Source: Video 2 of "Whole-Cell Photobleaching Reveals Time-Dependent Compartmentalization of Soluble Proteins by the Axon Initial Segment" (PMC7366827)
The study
The authors use fluorescence loss in photobleaching (FLIP) in cultured rat hippocampal neurons to study how proteins move and exchange between the cell body, dendrites and axon. A small region is bleached again and again while the whole cell is imaged; signal lost outside that region reflects exchange of molecules with it.

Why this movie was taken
It shows the soluble cytoplasmic protein mCherry (27 kDa) in a neuron after 5 days in vitro (DIV5), co-expressing a surface membrane probe, pHluoTM, which is shown in a companion movie. No drug treatment is mentioned. A single panel shows mCherry intensity in pseudocolour (dark blue low, through orange and yellow, to white high). The bleached zone, a disk 7.5 µm wide in the soma, is not drawn; bleaching starts after the first few time points and repeats every 30 s. Spinning-disk confocal z-stacks were taken at each time point. 120 frames, 30 s apart; printed clock 00:00 to 59:30 min. Scale bar 50 µm.

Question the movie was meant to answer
When a spot in the soma is bleached repeatedly, how does mCherry fluorescence change over time in different parts of the neuron?

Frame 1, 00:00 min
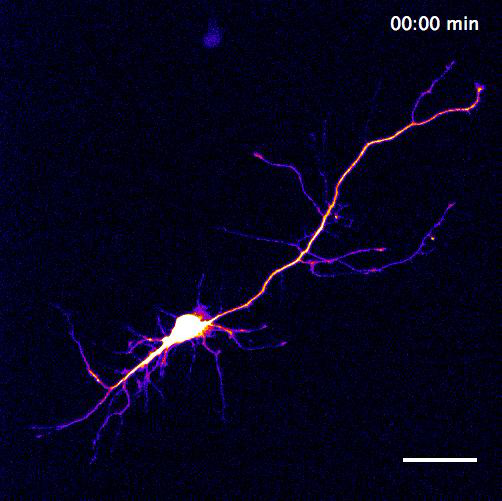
This young hippocampal neuron is already polarized. Its soma gives rise to a stout, tapering dendrite with many short side branches and, from the opposite pole, a thin process of fairly even calibre that runs roughly 250 µm. That process is probably the axon, judging by its length, its slender collaterals and the swollen, growth-cone-like tip, although no axonal marker is shown. Several shorter, thin neurites also leave the soma.

mCherry fills the cytoplasm without a known binding partner, so it should spread mainly by diffusion, and at 27 kDa it can also pass through nuclear pores. Its signal here partly reflects how much cytoplasm lies in each spot: the thick soma and proximal dendrite saturate the display, while fine branches are dim. Saturation may hide the first losses in the soma.

Bleaching has not begun, so this is the baseline, with mCherry reaching the distal tips of both arbors. Repeated bleaching will turn part of the soma into a sink for fluorescent molecules. Because diffusion time grows with the square of distance, dendrites within about 100 µm would be expected to drain in minutes, whereas the distal axon could take around an hour. An isolated compartment would keep its signal.

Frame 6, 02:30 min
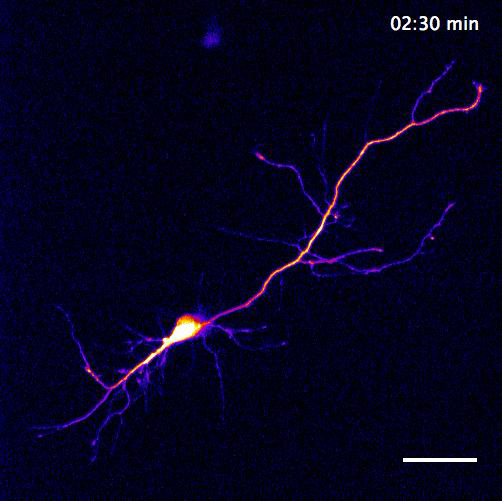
The soma has begun draining mCherry from all its processes. Signal holds steady through 01:30 and loss first shows at 02:00 around the axonal pole, where the display is not saturated. By 02:30 one flank of the cell body has dropped well out of saturation, so bleaching probably began just before 02:00. In the companion movie the surface probe's darkest disk lies on that same flank, so the early loss at the axonal pole need not mark the laser's position.

The short neurites on the soma and the first 40–60 µm of the presumed axon have dimmed too, although the laser targets only the soma. Their fluorescent molecules are exchanging with bleached ones from the cell body, and this reach within about a minute fits free cytoplasmic diffusion. The axon's base, already slightly dimmer than its middle at baseline, keeps about half its signal, while the distal shaft and tip have changed little.

The dendrite is draining just as early: 30–60 µm from the soma it has already lost about 30%. The dendritic pole and dendrite base still look brightest, probably because their large volume and display saturation hide the same loss.

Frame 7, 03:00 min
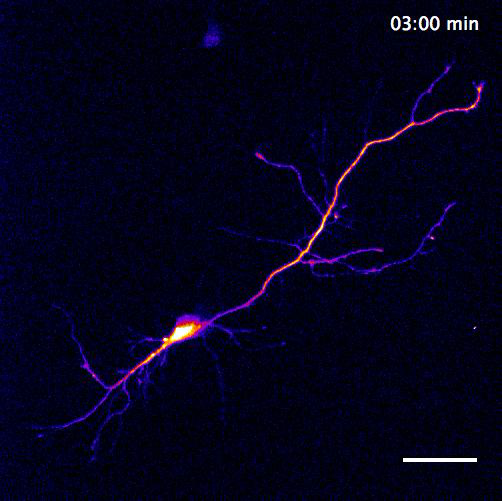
The dendritic arbor is rapidly losing mCherry to the somatic sink. The proximal dendrite has dropped out of saturation along most of its length and keeps only about half its baseline signal, and its outer branches keep roughly two thirds or more. The dendrite is therefore continuous with the bleached cytoplasm, and saturation, more than slow exchange, masked the earlier loss at its base.

Within the soma, the flank away from the dendrite has faded strongly, leaving a compact saturated core near the dendritic pole. Because the core is clipped, its true loss cannot be read yet: it may simply be the thickest part of the cell, dimming along with the dendrite, or it may be a nucleus exchanging mCherry more slowly through its pores. No nuclear marker is shown to decide.

The short somatic neurites are nearly depleted. In the presumed axon, the dimmed stretch now reaches roughly 60 µm, while the distal shaft and tip hold most of their signal, as expected if diffusion time rises steeply with distance.

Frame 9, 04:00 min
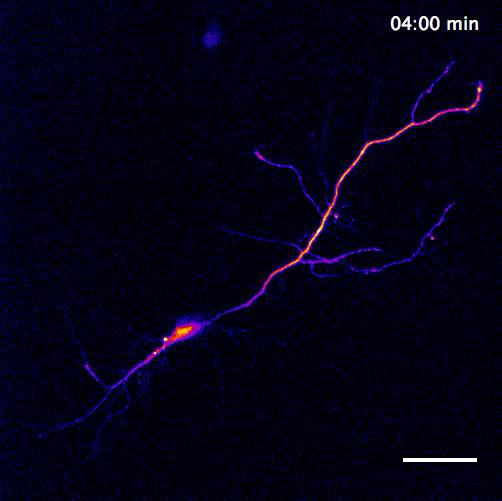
The somatic sink has now pulled down the core that stayed saturated earlier. It fades steadily through 03:30 and drops below saturation by 04:00, so the core exchanges with bleached cytoplasm. That fits either a nucleus emptying through its pores or simply a thicker region.

The dendritic arbor is draining throughout, with its outermost branches, about 120 µm from the soma, already faint. The presumed axon at a similar distance remains bright, though its dimmed base has deepened and the loss extends to roughly 80 µm. Path length alone does not explain this asymmetry. Probably the long distal axon and its collaterals act as a reservoir that keeps resupplying fluorescent mCherry, whereas the short, thin dendritic branches hold little. A restriction at the axon's base cannot be excluded.

Two puncta near the dendrite's base keep their signal while surrounding cytoplasm fades. They exchange slowly, perhaps because mCherry is enclosed in lysosomes, where it is known to resist acid and degradation.

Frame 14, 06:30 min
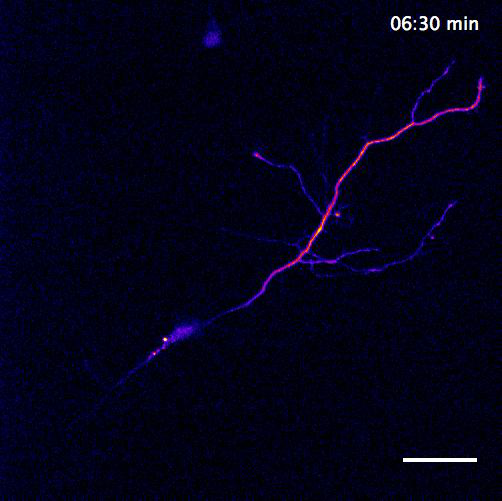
The soma and dendrite have now lost nearly all their mobile mCherry. The somatic core fades steadily at each step to a weak, diffuse signal, so little of its mCherry is retained. The dendrite dims along its whole length to about 5–10% of baseline, and its outer branches drop to near background by about 06:00. This fits a short arbor freely continuous with the sink and holding little reserve.

As the cytoplasm empties, the two bright puncta and a few weaker ones stand out at the dendrite's base, strengthening the case for a small, slowly exchanging pool, possibly lysosomal.

The presumed axon drains more slowly but now along its whole length. Relative to baseline, it keeps under a tenth of its signal at the base, about 60% at 100 µm and 70–80% farther out; the bright peak near 100 µm was there from the start and so reflects calibre. A smooth slope without a step suggests ongoing diffusion from a long reservoir and argues against a tight barrier at the base. The separate cell has not dimmed, so imaging alone does not explain these losses.

Meanwhile the growth-cone-like tip changes from a spread to a tapered shape reaching a few micrometres farther, and the surface probe in the companion movie shows the same remodelling.

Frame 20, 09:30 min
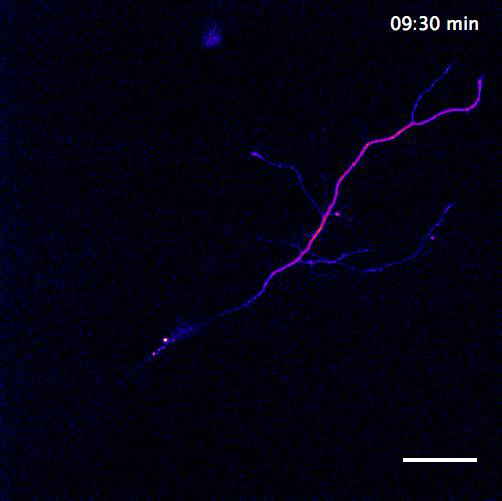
The presumed axon is now the neuron's main remaining store of mobile mCherry, and it is draining along its whole length. The somatic core fades almost to background, showing that it held no large retained pool. Axonal inflow continues, presumably, but a thin shaft delivers little into a large, repeatedly bleached soma.

The shaft dims gradually, and its peak about 100–115 µm out flattens so that stretches nearly 200 µm away are now almost as bright. The terminal stretch and growth-cone-like tip weaken too, leaving roughly half the baseline signal from about 120 µm to the tip. No abrupt step appears, supporting continuous diffusion back toward the soma. Collaterals fade alongside the shaft, as expected if they exchange with it. The separate cell keeps its signal, so the distal loss is exchange with the soma more than imaging bleaching.

The dendrite is almost empty apart from puncta at its base. The brightest persists while a neighbour fluctuates, still consistent with mCherry held in vesicles, perhaps lysosomes.

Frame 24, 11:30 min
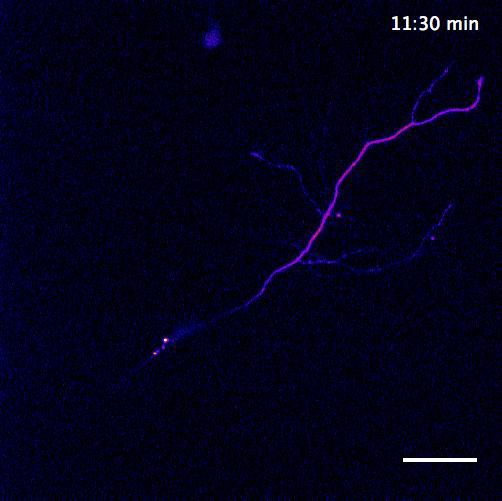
The presumed axon keeps emptying toward the soma, and its distal half is becoming the main remaining store of mobile mCherry. Its former peak fades until it roughly matches the shaft near 200 µm. The loss over these two minutes is similar in the middle shaft and at the growth-cone-like tip, each giving up about 15–20% of what it still held. Depletion has therefore already spread over the full length of roughly 260 µm, and the stretch nearest the sink is the emptiest, as expected for diffusion from a closed-ended tube.

The separate cell holds steady, so imaging bleaching probably contributes little to this loss. The collaterals dim further, the finest nearing background. Two small spots, one beside the shaft and one on a long collateral, still stand out, but they have faded about as much as the axon since baseline. That suits small swellings connected to the cytoplasm; in the companion movie the surface probe also shows a swelling on a short side branch at the first of these sites.

The soma stays nearly empty, with only a faint haze. The puncta at the dendrite's base persist through about 20 bleaching cycles, so they remain outside the freely exchanging pool.

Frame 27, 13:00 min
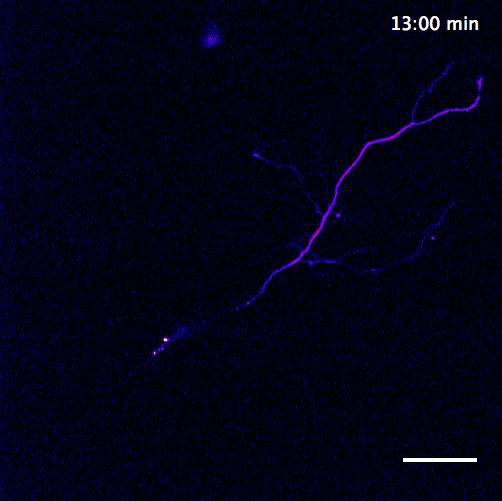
The presumed axon is still slowly giving up mCherry to the soma, and the loss involves its whole length. The shaft around 115 µm, the stretch near 200 µm and the growth-cone-like tip each lose about 15% of their remaining signal in these 90 s, keeping the overall profile: an almost empty base, a smooth rise, then a broad plateau. That fits depletion having reached the far end, so the remaining pool falls together and no longer as an advancing front. Brightness still combines concentration with calibre, so the plateau need not mean uniform concentration.

The separate cell stays steady, again pointing to exchange with the soma as the main cause.

The spot beside the shaft fades with its neighbourhood, which leans toward a small swelling connected to the axoplasm over a sealed vesicle. By contrast, the brightest punctum at the dendrite's base remains saturated, while the dendrite beyond it has practically merged with background.

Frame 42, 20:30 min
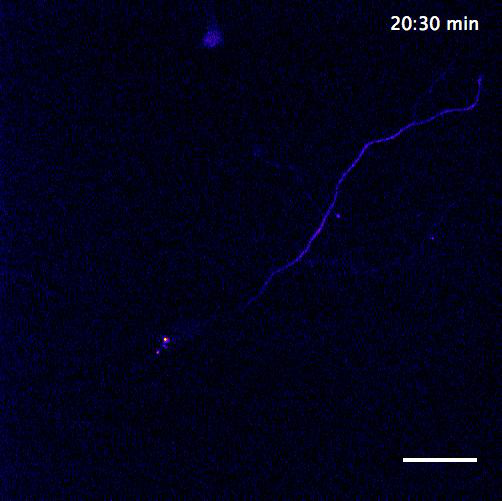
The presumed axon has lost about half of its remaining mCherry in 7.5 minutes, through a gradual decline along its whole length. The shaft around 115 µm, the stretch near 200 µm and the growth-cone-like tip dim together, while the slope up from an empty base persists. This fits the late phase of diffusion from a closed tube into a sink, when the profile shrinks but keeps its shape. The decay has a time constant of about 9 minutes; for a closed tube roughly 260 µm long that corresponds to a diffusion coefficient near 50 µm²/s, fast enough to imply little binding or obstruction.

The collaterals fall to near background, as expected for thin branches exchanging with the shaft. The separate cell does not dim, so imaging bleaching remains a minor contributor.

The spot beside the shaft now outlasts the fading axon, so it exchanges slowly; a swelling joined to the shaft through a thin neck could do this, as could a closed compartment.

At the dendrite's base, the outer punctum travels 4–5 µm toward its bright neighbour by 18:30, then slides part of the way back by 20:30, compatible with a mobile organelle.

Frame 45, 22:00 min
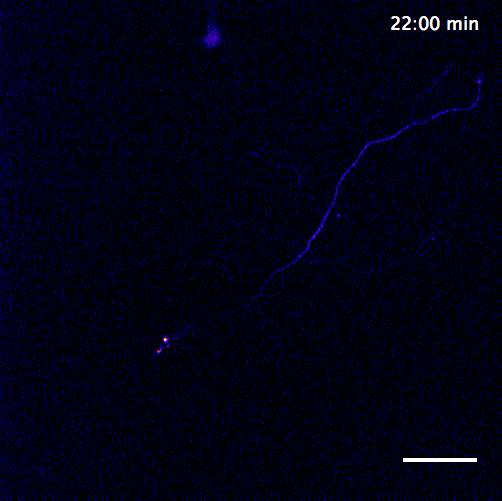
The presumed axon is still losing mCherry slowly to the soma. Over these 90 s the shaft dims slightly and keeps its rise from an empty base, while the separate cell stays steady, as expected for the slow tail of diffusive exchange. The tip dims within its usual flicker.

The clearest event is in the protected pool at the dendrite's base. The outer punctum moves about 3 µm toward its bright, stationary neighbour by 21:00, stays there through 21:30, then moves about half of the way back by 22:00. Such stop-and-go, two-way motion resembles late endosomes or lysosomes driven by opposing microtubule motors, although drift within a crowded cytoplasm is possible. It brightens at 21:00 and 21:30 and dims again by 22:00, so its weak signal at 20:30 was not lasting mCherry loss; a shift in depth or brief overlap of organelles is more likely.

The spot beside the shaft drops by about a third at 21:30, so it does exchange with the cytoplasm, which favours a connected swelling on a side branch over a sealed compartment.

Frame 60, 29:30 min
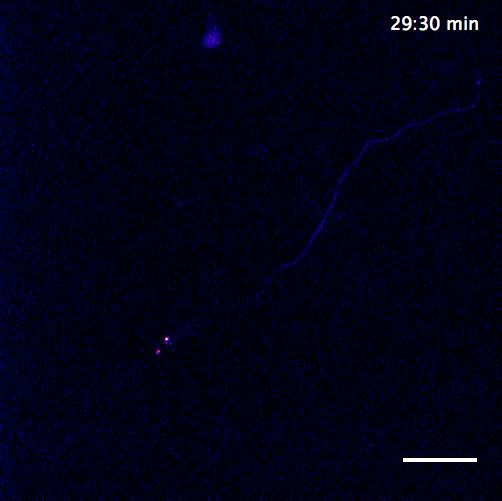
The presumed axon has given up about half of its remaining mCherry to the soma, leaving a faint pool along the shaft of roughly 5–7% of baseline. The loss is gradual, with no sudden step: the middle shaft, the stretch near 200 µm and the tip dim together, and the side branches sink into background. The separate cell keeps a similar signal over these 7 minutes, so exchange with the bleached soma remains the main explanation. The tip therefore holds no large trapped pool. The shaft's visible start lies farther from the soma, but probably only because its dim base has crossed the detection limit.

The spot beside the shaft persists to about 26:00, then drops to barely detectable. This fits a swelling on a thin side branch that drains slowly into the shaft, although a vesicle leaving focus is possible.

The two main puncta at the dendrite's base stay visible after roughly 55 bleaching cycles, still separate from the mobile pool, although both lose some signal. The outer one keeps shuttling back and forth over 1–2 µm without net approach to its neighbour.

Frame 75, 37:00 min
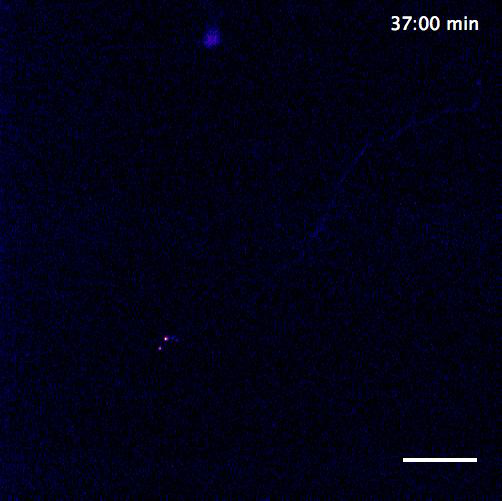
The presumed axon is close to exhausting its mobile mCherry. Its shaft fades gradually from 29:30 to 37:00, leaving only a broken trace of the middle and distal stretches, about 3–4% of baseline, and a barely detectable tip. The visible start retreats a further 20–30 µm from the soma, as expected when a profile that is lowest near the sink shrinks below the detection limit. The axon itself has not withdrawn: in the companion movie the surface probe still outlines its middle and distal shaft at this time. The separate cell stays steady, so exchange with the bleached soma still best explains the loss. Nearly all axonal mCherry thus belonged to one connected, diffusible pool.

The protected pool keeps rearranging. The outer punctum creeps 2–3 µm toward its nearly stationary bright neighbour, and by 34:30 two weaker spots lie in a short row on that neighbour's somatic side. Such independent movements suit separate vesicles, probably endosomes or lysosomes. Both main puncta are dimming slowly, but retention through about 70 bleaching cycles still indicates very slow exchange with the cytoplasm.

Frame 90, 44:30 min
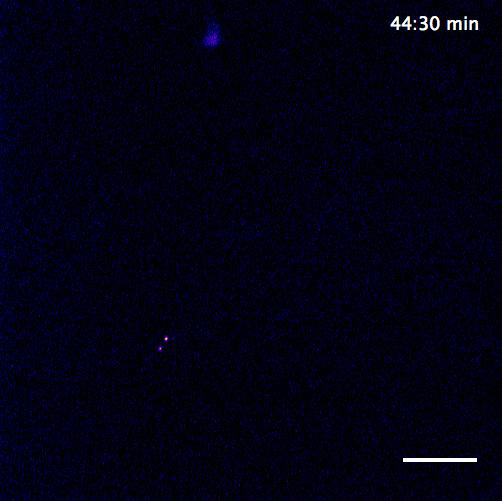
The presumed axon has now given up practically all its detectable mobile mCherry to the soma. Its remaining trace thins gradually, with only fragments of the middle and distal shaft left by 43:00 and almost nothing distinguishable by 44:30. The tip is lost as well, so no sizeable trapped axonal pool emerges as the soluble protein drains. A small residue could still lie below the detection limit. The separate cell keeps its signal, so exchange with the bleached soma remains the best explanation.

The two main puncta at the dendrite's base persist through roughly 85 bleaching cycles. The outer one only jitters by 1–2 µm, as a tethered or confined organelle might, and shows no further dimming over these minutes, while its brighter neighbour declines slowly. The weaker spots on the somatic side of that neighbour fade to almost nothing. They may be leaking or bleaching slowly, or moving out of range, so the protected pool is probably not uniform.

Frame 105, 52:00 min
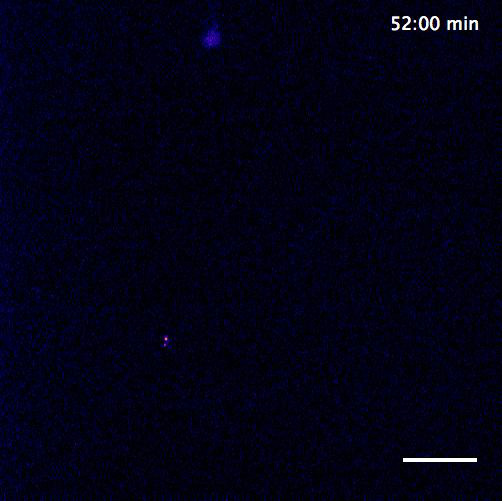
The neuron now shows no detectable mobile mCherry. Soma, dendrite and presumed axon stay at background from 44:30 to 52:00, and no recovery shows anywhere, so any newly made or still-trapped protein is too little to detect. The separate cell keeps a broadly similar signal.

What remains is the protected pool at the dendrite's base, still visible after about 100 bleaching cycles. The outer punctum jitters 6–9 µm from its neighbour until about 48:30, then closes in, covering 5–6 µm in all between 47:00 and 51:00, and holds there, about 4 µm away and still separate. The neighbour barely moves, so the whole cell has not simply shifted. This weakens my earlier suggestion that the outer punctum is tethered. Its average pace, 1–2 µm per minute, is far below known motor speeds, so it probably makes short runs between pauses, as a late endosome or lysosome could, although passive drift remains possible. Its brightness fluctuates and may be slightly lower by the end.

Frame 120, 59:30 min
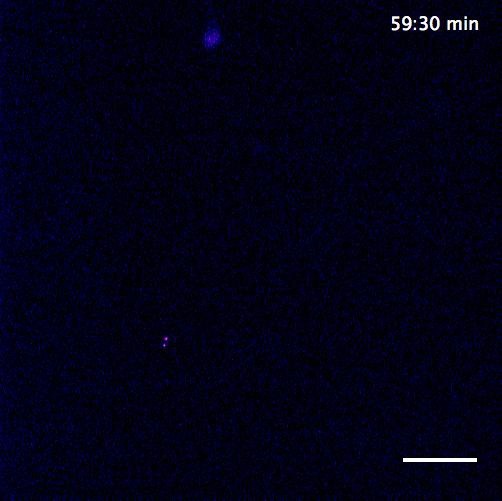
The neuron ends the hour with no visible change in its soluble pool. Soma, dendrite and presumed axon stay at background from 52:00 to 59:30, while the separate, unbleached cell keeps its signal. Bleaching therefore still outpaces any new supply, and maturation of newly made mCherry adds nothing detectable.

The two puncta at the dendrite's base survive about 115 bleaching cycles. The outer one stops travelling and stays 4–5 µm from its neighbour, shifting by no more than about a micrometre, so it has entered a pause, as an intermittently transported endosome or lysosome could. The neighbour flickers around a slow decline, and both puncta have now lost roughly half of the signal they had at 13:00. They are probably leaking very slowly, or bleaching slowly under scattered laser light; the steady separate cell argues against general imaging bleaching.

Across the movie, the dendrite empties with a time constant of about 1.5 minutes and the axon with one of about 9 minutes, as expected for diffusion through one continuous cytoplasm into a somatic sink.

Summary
MCherry in this DIV5 neuron behaves as one connected pool that drains through a bleached soma. At baseline (00:00) it fills the soma, a branched dendrite about 120 µm long and a presumed axon of roughly 260 µm. Loss begins around 02:00 near the axonal pole of the soma. By 02:30 it has reached the short neurites, the axon base and the dendrite, which has already lost about 30% at 30–60 µm. By 06:30 the soma and dendrite are nearly empty, while the axon slopes from an almost empty base to 60–80% of its baseline signal beyond 100 µm. The axon then fades along its whole length, tip included (09:30–30:00), is a faint trace at 37:00 and is practically undetectable by 44:30. No recovery follows up to 59:30. The separate cell keeps its signal, so imaging alone does not explain the loss. Two puncta at the dendrite's base outlast the soluble pool.

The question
Repeated bleaching in the soma depletes soluble mCherry throughout the neuron, with timing that depends on compartment. Soma, short neurites and dendrite lose nearly all of it within about 5 minutes of bleaching, the dendrite with a time constant of about 1.5 minutes. The axon loses it from the base outward, then along its whole length, over roughly 40 minutes, with a time constant of about 9 minutes. Diffusion time grows with the square of tube length, and one diffusion coefficient of about 40–60 µm²/s roughly accounts for both arbors. The movie answers clearly for order and timing, and shows no large immobile pool outside the puncta. Rates are approximate: they assume a linear colour scale, display saturation hides early somatic loss, faint residues may lie below detection, this is one neuron, and the axon is identified by shape alone. In the companion movie the surface probe stays in the distal axon and in much of the dendrite throughout the hour, so fast depletion belongs to the soluble protein.

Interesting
Two puncta at the dendrite's base survive about 115 bleaching cycles, although they slowly lose about half of the signal they had at 13:00. The outer one moves intermittently and in both directions, ending 7–8 µm nearer its neighbour than at 06:30. They have no counterpart in the surface-probe movie and are probably lysosomes or late endosomes; mCherry is known to keep its fluorescence in the acidic lysosome (PMC3931630). I am confident of slow exchange, much less of identity. LAMP1 or LysoTracker co-labelling and nocodazole would test identity and motor-driven movement.

At matched distances of about 120 µm, the dendrite empties while the axon stays bright (04:00–06:30). The axon's greater length and collaterals can explain this without a special barrier, since the same diffusion coefficient fits both arbors. A mild restriction at the axon's base is not excluded. Ankyrin-G labelling and local photoactivation on either side of the base would test it.

The presumed axon's tip changes from a spread shape (00:00) to a tapered one reaching a few micrometres farther (06:30). The surface probe in the companion movie shows the same change, so this is growth-cone remodelling and not only mCherry leaving thin lamellae. Whether somatic bleaching influences it is unknown; unbleached controls would tell.

